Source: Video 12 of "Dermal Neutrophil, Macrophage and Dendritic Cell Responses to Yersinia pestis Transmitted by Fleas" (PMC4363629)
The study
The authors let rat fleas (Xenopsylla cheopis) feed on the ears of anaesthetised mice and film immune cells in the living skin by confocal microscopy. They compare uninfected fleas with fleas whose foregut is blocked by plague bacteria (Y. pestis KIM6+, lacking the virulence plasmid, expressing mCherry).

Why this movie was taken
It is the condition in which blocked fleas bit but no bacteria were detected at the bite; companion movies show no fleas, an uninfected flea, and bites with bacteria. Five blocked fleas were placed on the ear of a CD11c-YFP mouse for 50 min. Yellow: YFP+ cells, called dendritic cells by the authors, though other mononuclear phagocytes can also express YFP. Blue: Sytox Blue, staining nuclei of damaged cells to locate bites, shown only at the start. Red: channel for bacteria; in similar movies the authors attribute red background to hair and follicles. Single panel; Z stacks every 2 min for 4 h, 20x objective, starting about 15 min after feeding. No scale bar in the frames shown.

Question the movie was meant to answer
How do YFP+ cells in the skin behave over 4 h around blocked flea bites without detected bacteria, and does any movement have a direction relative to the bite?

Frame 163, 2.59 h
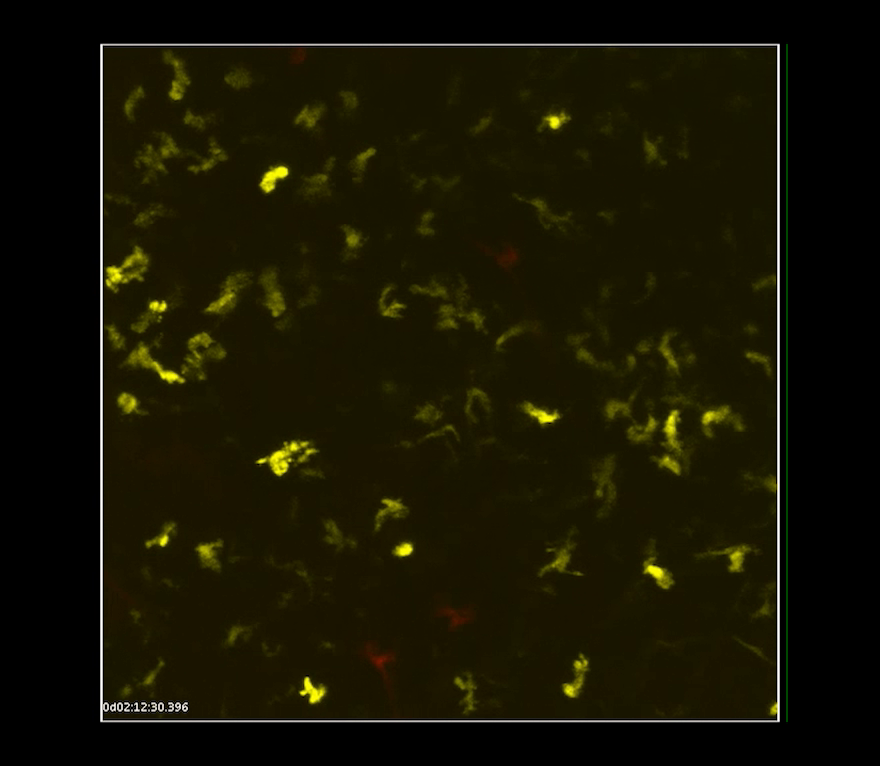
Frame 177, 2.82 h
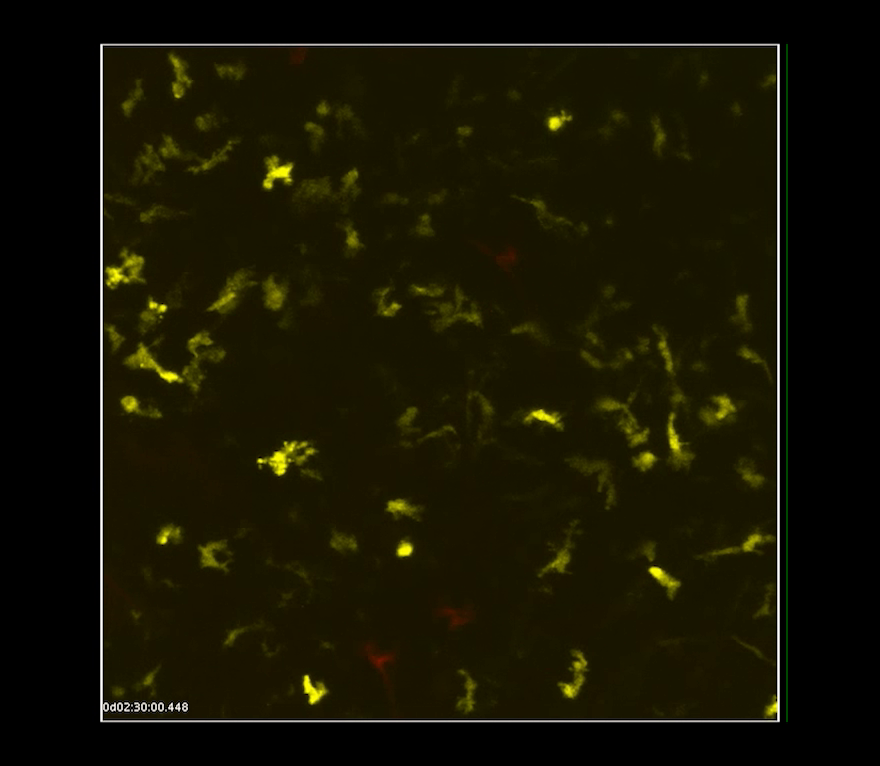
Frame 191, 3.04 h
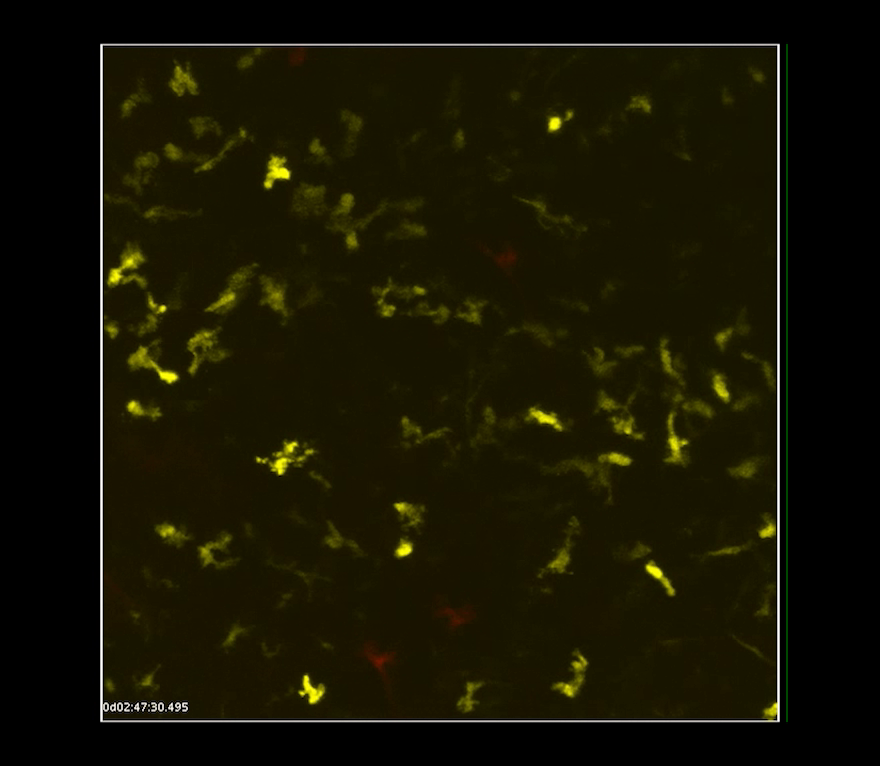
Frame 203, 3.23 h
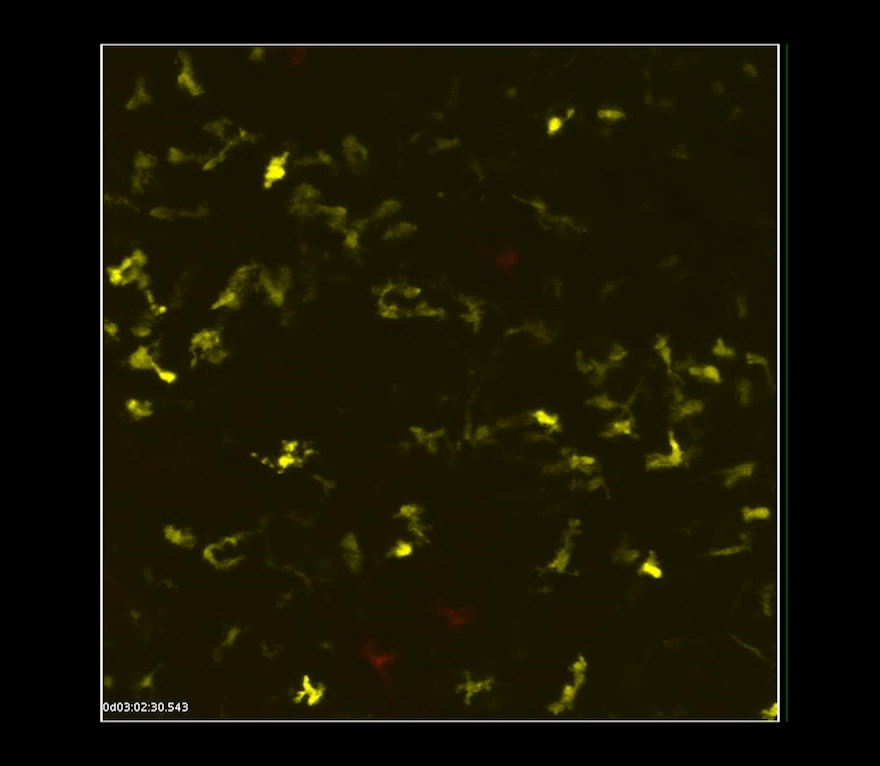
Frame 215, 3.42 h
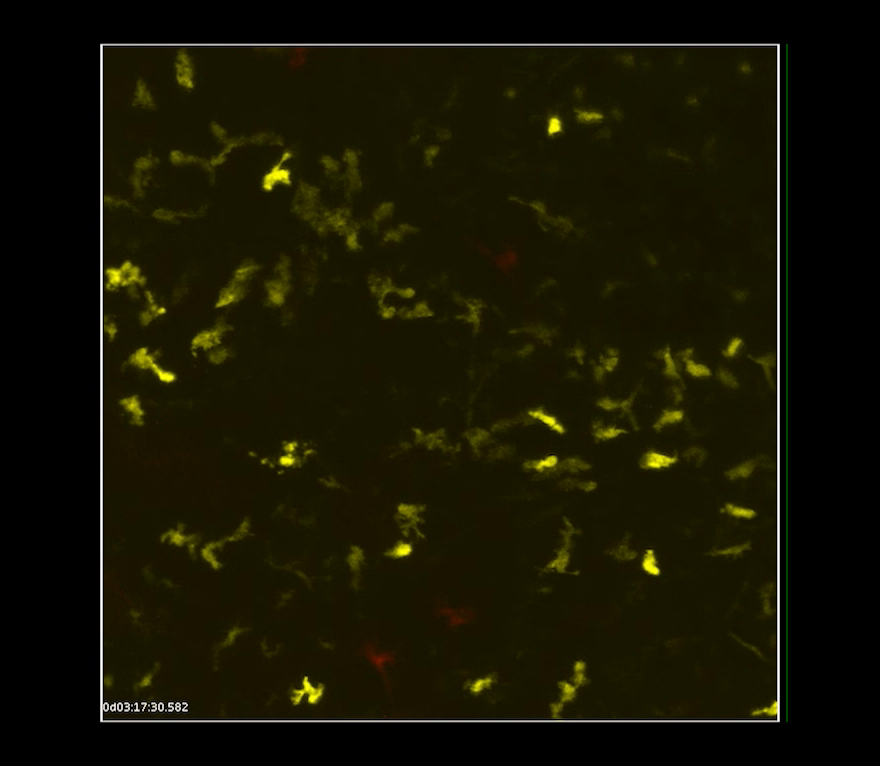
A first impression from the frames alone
Late, local convergence of dim YFP+ cells from several sides onto a bite with no detected bacteria. Seen: for about 2 h on the movie's clock the site has little more than one adjacent dim cell and a nearby bright cell. From about 2:30 dim cells come in from the upper-edge side, the opposite side and later from below. Their outlines merge, and by the end arms of elongated cells point into one mass. My earlier measurement put local YFP+ cover at 4% rising to 24%, against about 5% to 6% for the whole field. Known: resident macrophages can cover small wounds within minutes by extending processes, and neutrophil swarms also form quickly. A 2-3 h lag with cell bodies crawling in fits neither well. Inference: a secondary signal, such as one from dying neutrophils or activated stroma (neither labelled here), may recruit mononuclear phagocytes after the wound. Flea saliva or a few undetected bacteria are alternatives.

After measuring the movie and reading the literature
Skin immune cells gather late at flea bite
At one of two plague-flea bites with no visible bacteria in one movie, fluorescent immune cells in mouse skin change little for about two hours of filming and then crawl inward from several sides to form a cluster, a movement the authors report without describing its delay.

The cause of this movement cannot be tested here: neutrophils and stroma are unlabelled, depth is lost in the projection, and the imaged bite was not shown to be free of bacteria. What can be seen is one bite of two, in one movie.

At that upper bite, YFP+ cells change little for about two hours of imaging. Then cells move in from several sides and their outlines merge. Cover within 30 px of the damaged nuclei is 0.4% at 140 min, 17% at 180 and 41% at 240. By the end the strongest local gain in the field lies beside this bite, +38 points at 45 px radius, against at most +13 with an uninfected flea and +19 with none. Inward drift strengthens in the second half, where the bite ranks above 98% of positions. Drift and focus do not explain it.

Several measurements cut the other way. The lower bite hardly responds. Until about 172 min the largest gain was elsewhere in the field. At 30 px radius the no-flea movie reaches +41 at a corner, against +60 here. Two damaged spots in the uninfected-flea movie also gain cells late, to 19%, within 30 px only. Inward bias is already modest at the start. In S11 a late gain surrounds the bacteria, but its large Sytox spots do not fill.

The cells are probably local. As the centre fills the surrounding ring empties, and signal within 200 px ends 8% above its start, though 20% above its minimum. This fits the authors' remark that there was no net influx.

The lag need not mean a secondary signal. Shape turnover rises over the whole field and first far from the bites, so part of the delay may be recovering motility after the 50 min chamber; controls had 10 min. Undetected bacteria are plausible: 8 of 10 plated CD11c-YFP mice had ear bacteria, including 3 of 3 with five fed fleas, although the filmed mouse is not identified and no red excess is visible. Bites happened roughly 15 to 65 min before imaging, by inference from the protocol.

The paper already reports movement toward some blocked bites without bacteria, citing this movie, plots direction in Fig 6 and names the likely causes. Left over are timing, cluster shape and the unequal bites. A similar lag is published for scalp wounds, with blood monocytes. Interest is low to moderate. A 50 min empty chamber, a neutrophil reporter and culture of the bite would decide.

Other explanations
1. Secondary relay from dying neutrophils or activated stroma (first reader). FOR: lag; S1 and S2 show bright neutrophils at bites by about 1 h; dermal macrophages take up dying neutrophils at sand fly bites. AGAINST: neither is labelled here; the paper says DCs moved randomly at uninfected bites although neutrophils gather at one in S1. Untested. About 25%.
2. The lag is recovery of motility, not a late signal. FOR: shape turnover rises over the whole field, 0.23 to 0.50, and first more than 200 px from both bites (0.27 to 0.49 by about 60-90 min); S11 rises 0.36 to about 0.6; S9 (0.33 to 0.39) and S10 (0.44 to 0.57, back to 0.50) are flatter. Blocked-flea ears wore the chamber 50 min, controls 10 min. AGAINST: does not explain the inward bias. As contributor to the delay: about 50%. Untested without a 50 min empty chamber.
3. Wound damage or saliva alone. FOR: dim macrophages move to uninfected bites; scalp wounds show a similar lag; small core rises in S9. AGAINST: no S9 gain of this size or width. About 25%.
4. Chance clustering or projection. FOR: +41 at R=30 at an S10 corner and larger gains elsewhere in this field until about 172 min; one bite. AGAINST: the final field maximum lies at the bite at R=30 and 45; ring emptying. About 12%.
5. Influx from blood or depth. FOR: signal within 200 px rises 20% from its minimum. AGAINST: only 8% from start. About 10%.

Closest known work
PMC4363629 (source, opened in large part): nearest. Same movie, same directed movement; left over are the timing, the cluster and the unequal bites.
PMC4182700 (opened in part): scalp wounds; mononuclear cell density constant for 170 min then about tenfold by 250 min; velocity rises 90-180 min. Same lag without infection; differs in large wound and blood monocytes.
PMC2583051 (opened in part): CD11c-YFP ear; dermal DCs crawl at 3.7 um/min at rest and slow after Leishmania or systemic LPS. Same reporter and tissue; arrest, not delayed convergence.
PMC7660907 (opened in part): sand fly bites; neutrophil swarm from 1 h, macrophages taking up neutrophils. Possible relay; different vector and cells.
PMC4177749 (not opened, listing only): immune response to flea saliva.

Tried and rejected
Focus change (sharpness stable). Drift (about 8 px). Visible bacteria at the bite (S11 bacteria as positive control). A response at both bites (lower core nearly empty). A clean absence in S9: rejected, small core rises are there. Consistent inward bias at S11 Sytox spots: not found. The tracker finds about 300 spots per frame, so it follows parts of cells, and its S10 maxima lie at the field edge; only bite ranks were used. No significance claimed: one bite, overlapping windows. Not run: 3D tracking, random-point statistics over many ears, neutrophil labelling, culture of the imaged bite.

